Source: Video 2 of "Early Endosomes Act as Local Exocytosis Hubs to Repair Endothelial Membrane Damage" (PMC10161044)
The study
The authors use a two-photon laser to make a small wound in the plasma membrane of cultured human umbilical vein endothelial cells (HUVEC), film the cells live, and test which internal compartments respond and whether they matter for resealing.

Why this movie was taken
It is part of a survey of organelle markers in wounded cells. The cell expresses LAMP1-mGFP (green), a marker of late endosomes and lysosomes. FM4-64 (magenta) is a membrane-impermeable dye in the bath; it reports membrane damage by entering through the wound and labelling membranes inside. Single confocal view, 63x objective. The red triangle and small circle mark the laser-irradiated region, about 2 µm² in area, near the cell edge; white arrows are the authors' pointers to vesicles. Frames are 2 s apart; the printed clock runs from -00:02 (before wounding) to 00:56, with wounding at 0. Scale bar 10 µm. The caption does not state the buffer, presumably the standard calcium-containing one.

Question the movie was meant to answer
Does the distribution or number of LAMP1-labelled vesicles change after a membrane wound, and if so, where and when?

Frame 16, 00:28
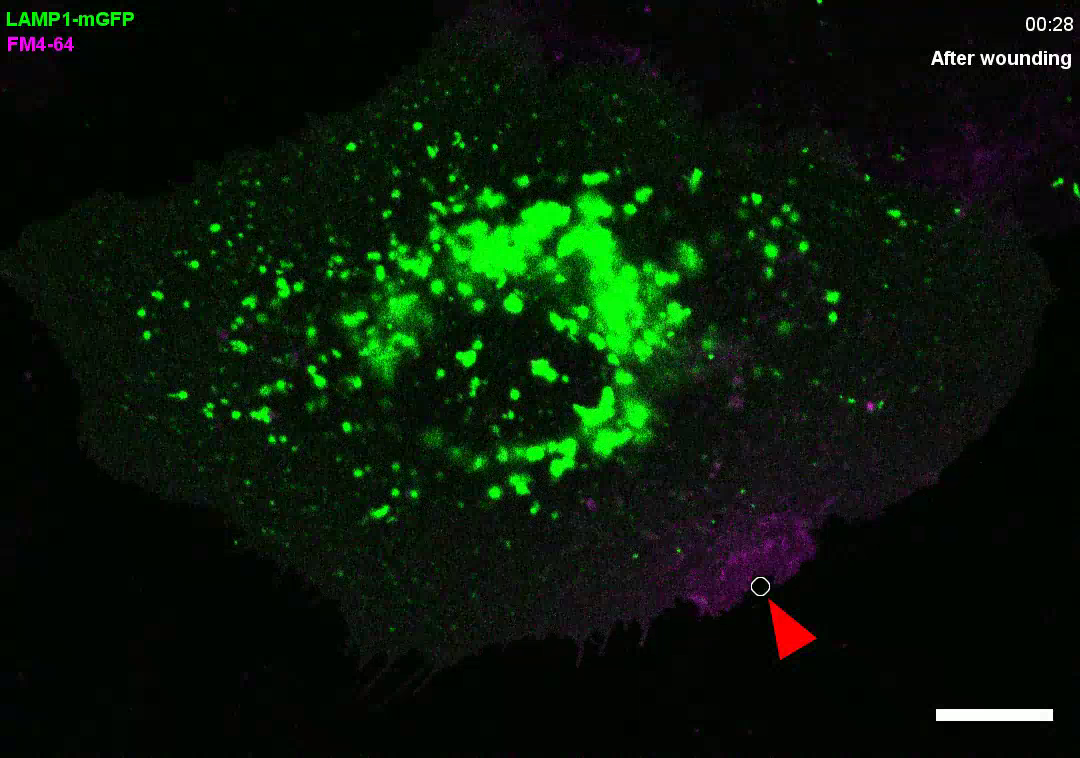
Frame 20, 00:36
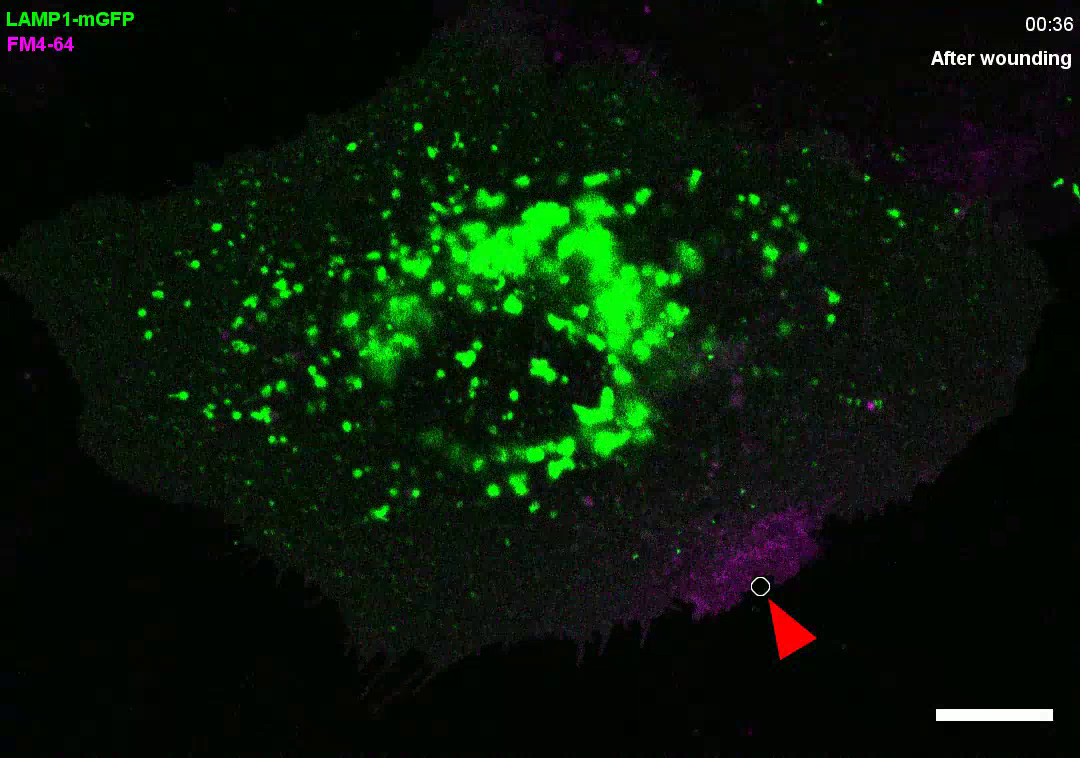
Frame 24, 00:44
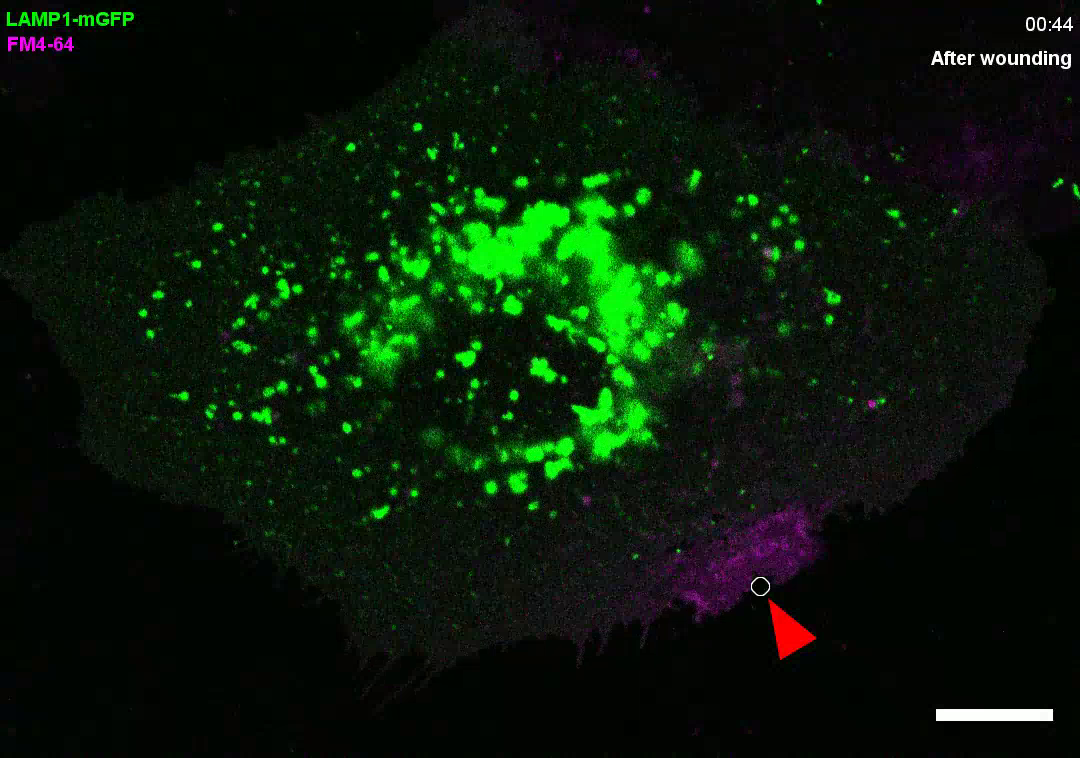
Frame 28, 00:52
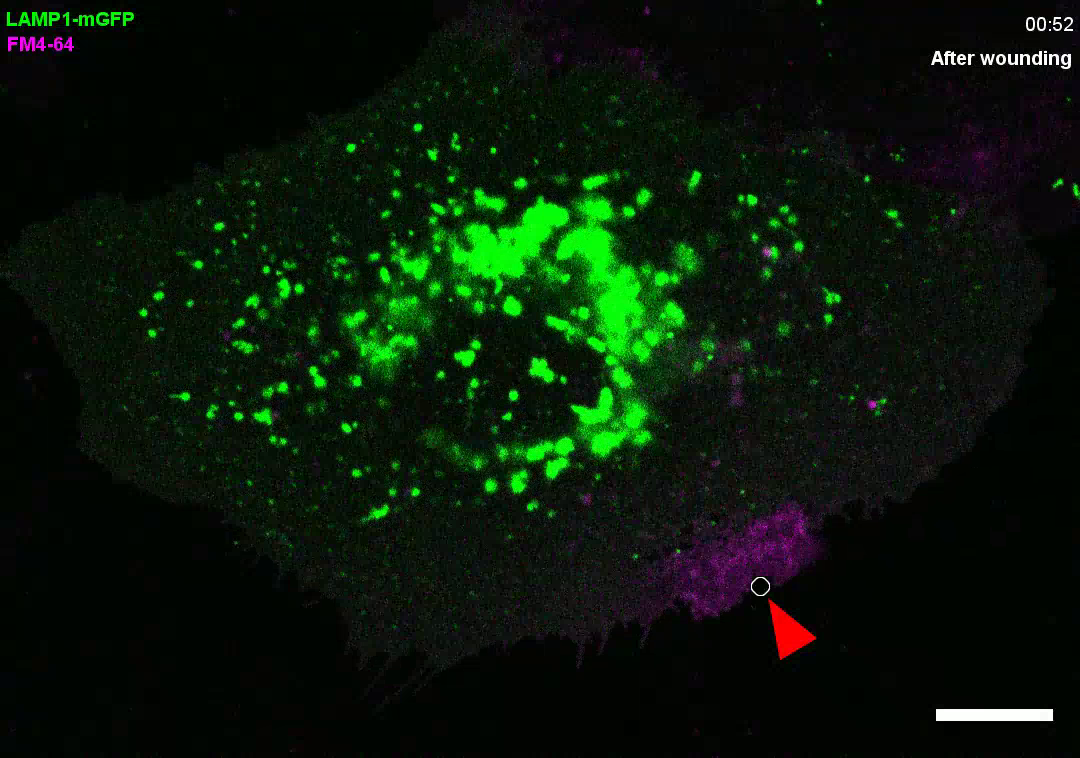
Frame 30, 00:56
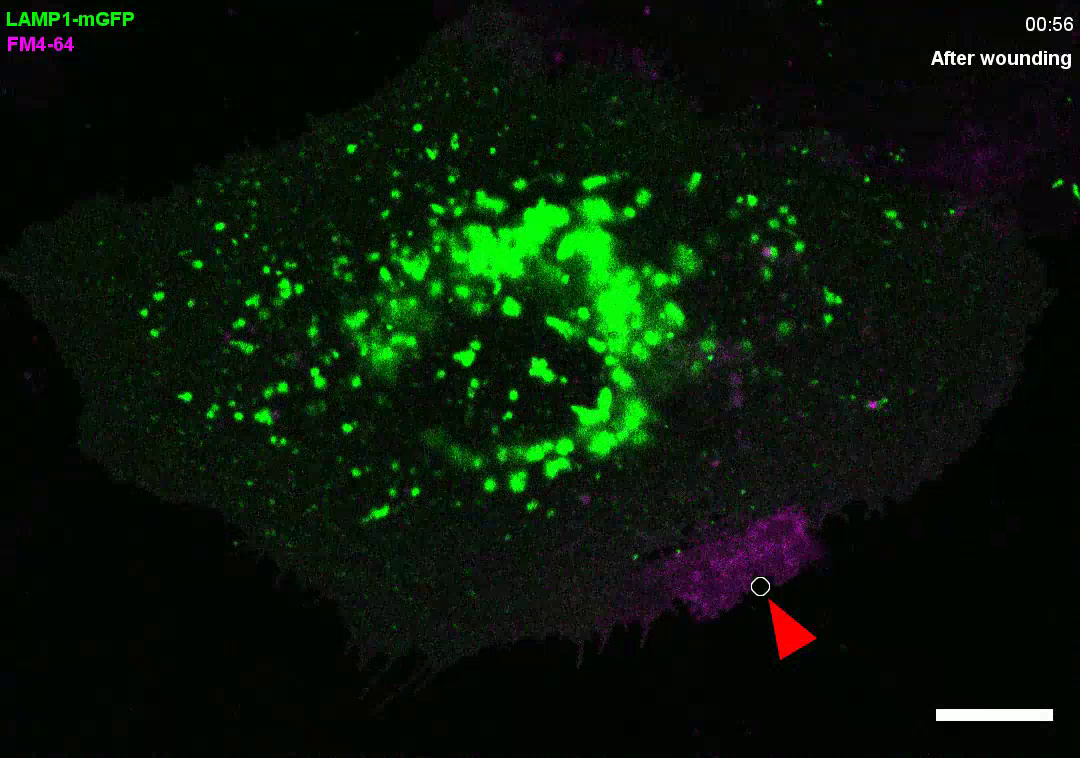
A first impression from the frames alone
The wound patch brightens a second time, sharpens its inner boundary and pushes the margin outward. Seen: dye levels off at about 10-28 s, then rises by roughly a fifth while the margin bulges by a micrometre or more. The patch becomes a compact band along the edge, with a sharper inner border and no deeper spread, then flattens by about 00:52. The band spans roughly 11 µm of edge, far more than the 2 µm² irradiated area. Inference: a second phase gathers or folds membrane at the repair site (bleb-like protrusion, membrane accumulation, cortex rebuilding) rather than simple leakage. A barrier may also confine the labelled membrane.

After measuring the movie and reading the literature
Dye at a healed wound brightens in place
In one of three filmed human endothelial cells, the dye-stained strip at a laser wound brightened again by about a fifth half a minute after injury, mostly along its inner side, while the area just behind it dimmed; the cause is untested.

The decisive tests (dye washout, z-stack, membrane and actin markers) cannot be run on this movie, and the effect does not repeat at its full size: 1 of 3 FM4-64 cells shows it. In the other two the hot core gains 2% and 5%.

In this cell, FM4-64 enters at the wound and within about 10 s marks a strip about 12 µm long and 5 µm deep. Strip intensity holds at 49.9 ± 0.4 from 12 to 28 s and then climbs to 60.8, a 22% gain. The strip is unsaturated and drift is about 0.1 µm. Stained regions of adjacent cells gain 1-8%, so some of the rise may be global, but not most. The gain is strongest along the inner side of the strip and weakest at the margin, and the inner border becomes two to three times steeper than during the plateau. That border had, however, already been fairly sharp at 8-10 s.

The margin claim is mostly wrong in timing. The edge advances about 0.4 µm from 8 to 28 s, before the second rise, and only about 0.15-0.2 µm afterward; it does not flatten by 52 s. One adjacent margin retracts, exaggerating the bulge.

The zone 7-16 µm from the wound dims while the inner 7 µm gains. This argues against simple flooding through a reopened wound, but does not show transfer: dimming began before 28 s, the local total rises 5-8%, and faint signal beyond 16 µm keeps growing. Bright features grow in place and no sliding streaks were seen.

My best guess, at about 50%, is continued clustering, folding or thickening of labelled membrane after closure. It fits the paper's 30 s resealing and its electron microscopy of cells fixed 40 s after wounding, with vesicles and a membranous cap at the wound. Slow dye uptake and a local lift into focus remain open. 'Bleb', 'cortex rebuilding' and 'barrier' are untested.

The source paper plots whole-cell dye only and reads localized dye as resealing. Fig S5 and several other figures were not opened. Two-step FM accumulation at wounds is already published in Dictyostelium, and the same laboratory has since measured an FM4-64 'delineation site' in HUVEC. What remains new is a single example in an endothelial cell of inner-side brightening with dimming behind.

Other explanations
1. Continued dye binding from the bath (slow partitioning into exposed wound-zone membrane, or slight residual leak): about 25%. For: dye stays in the bath, the local total rises 5-8%, far signal rises throughout. Against: 7-16 µm dims and far spread does not speed up at 28 s. Not excluded.
2. Local thickening or lifting into focus: about 15%. For: single plane; an adjacent margin retracts; faint blurred signal appears just outside the strip. Against: no matching focus change in neighbouring stained membrane or drift. This is the first reader's own refutation test and cannot be run.
3. Gain, scaling or whole-field focus as the whole cause: about 10%. For: one neighbour region gains 5-8%. Against: the strip gains 22% while the zone behind loses 20%. It may explain a minority of the rise.
4. Bulging drives the second rise: poorly supported, since most advance precedes it.
5. Diffusion barrier: untested; immobile clustered membrane explains a stable border equally well.

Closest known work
Nearest: PMC7226253 (opened). Dictyostelium laser wounds; FM1-43 at the wound accumulates in two steps, fast then gradual, the second 'very subtle' in controls and clearer with latrunculin A. Same: two-phase local FM signal. Differs: amoeba, spot-like plug. Left as new: one HUVEC example with the gain on the inner side of a 12 µm strip and dimming behind.
PMC11672324 (opened): same lab and cell type; FM4-64 'delineation site' round the wound named and its area measured; clathrin endocytosis near the wound after 30-40 s. Differs: no second local brightening in passages read.
PMC9527316 (opened): FM4-64 stays at the wound when endothelial resealing succeeds.
PMC8509258 (opened): review; blebbing and actin-rich protrusions after resealing.
PMC7409186, PMC8877144 (search abstracts only): annexins at muscle wounds.

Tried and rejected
The first whole-cell mask selected background; its numbers in a check are discarded and replaced by a check. Fixed-threshold edges are biased by brightening, so a relative-height edge was added. Outward-moving streaks were sought as evidence of transport: none seen. Whole-field drift and saturation rejected; global gain rejected as the whole cause but not as a contributor. A simple one-to-one transfer from the zone behind into the strip is not supported, because totals rise and dimming starts early. First band analysis failed on overlay position and was rerun.

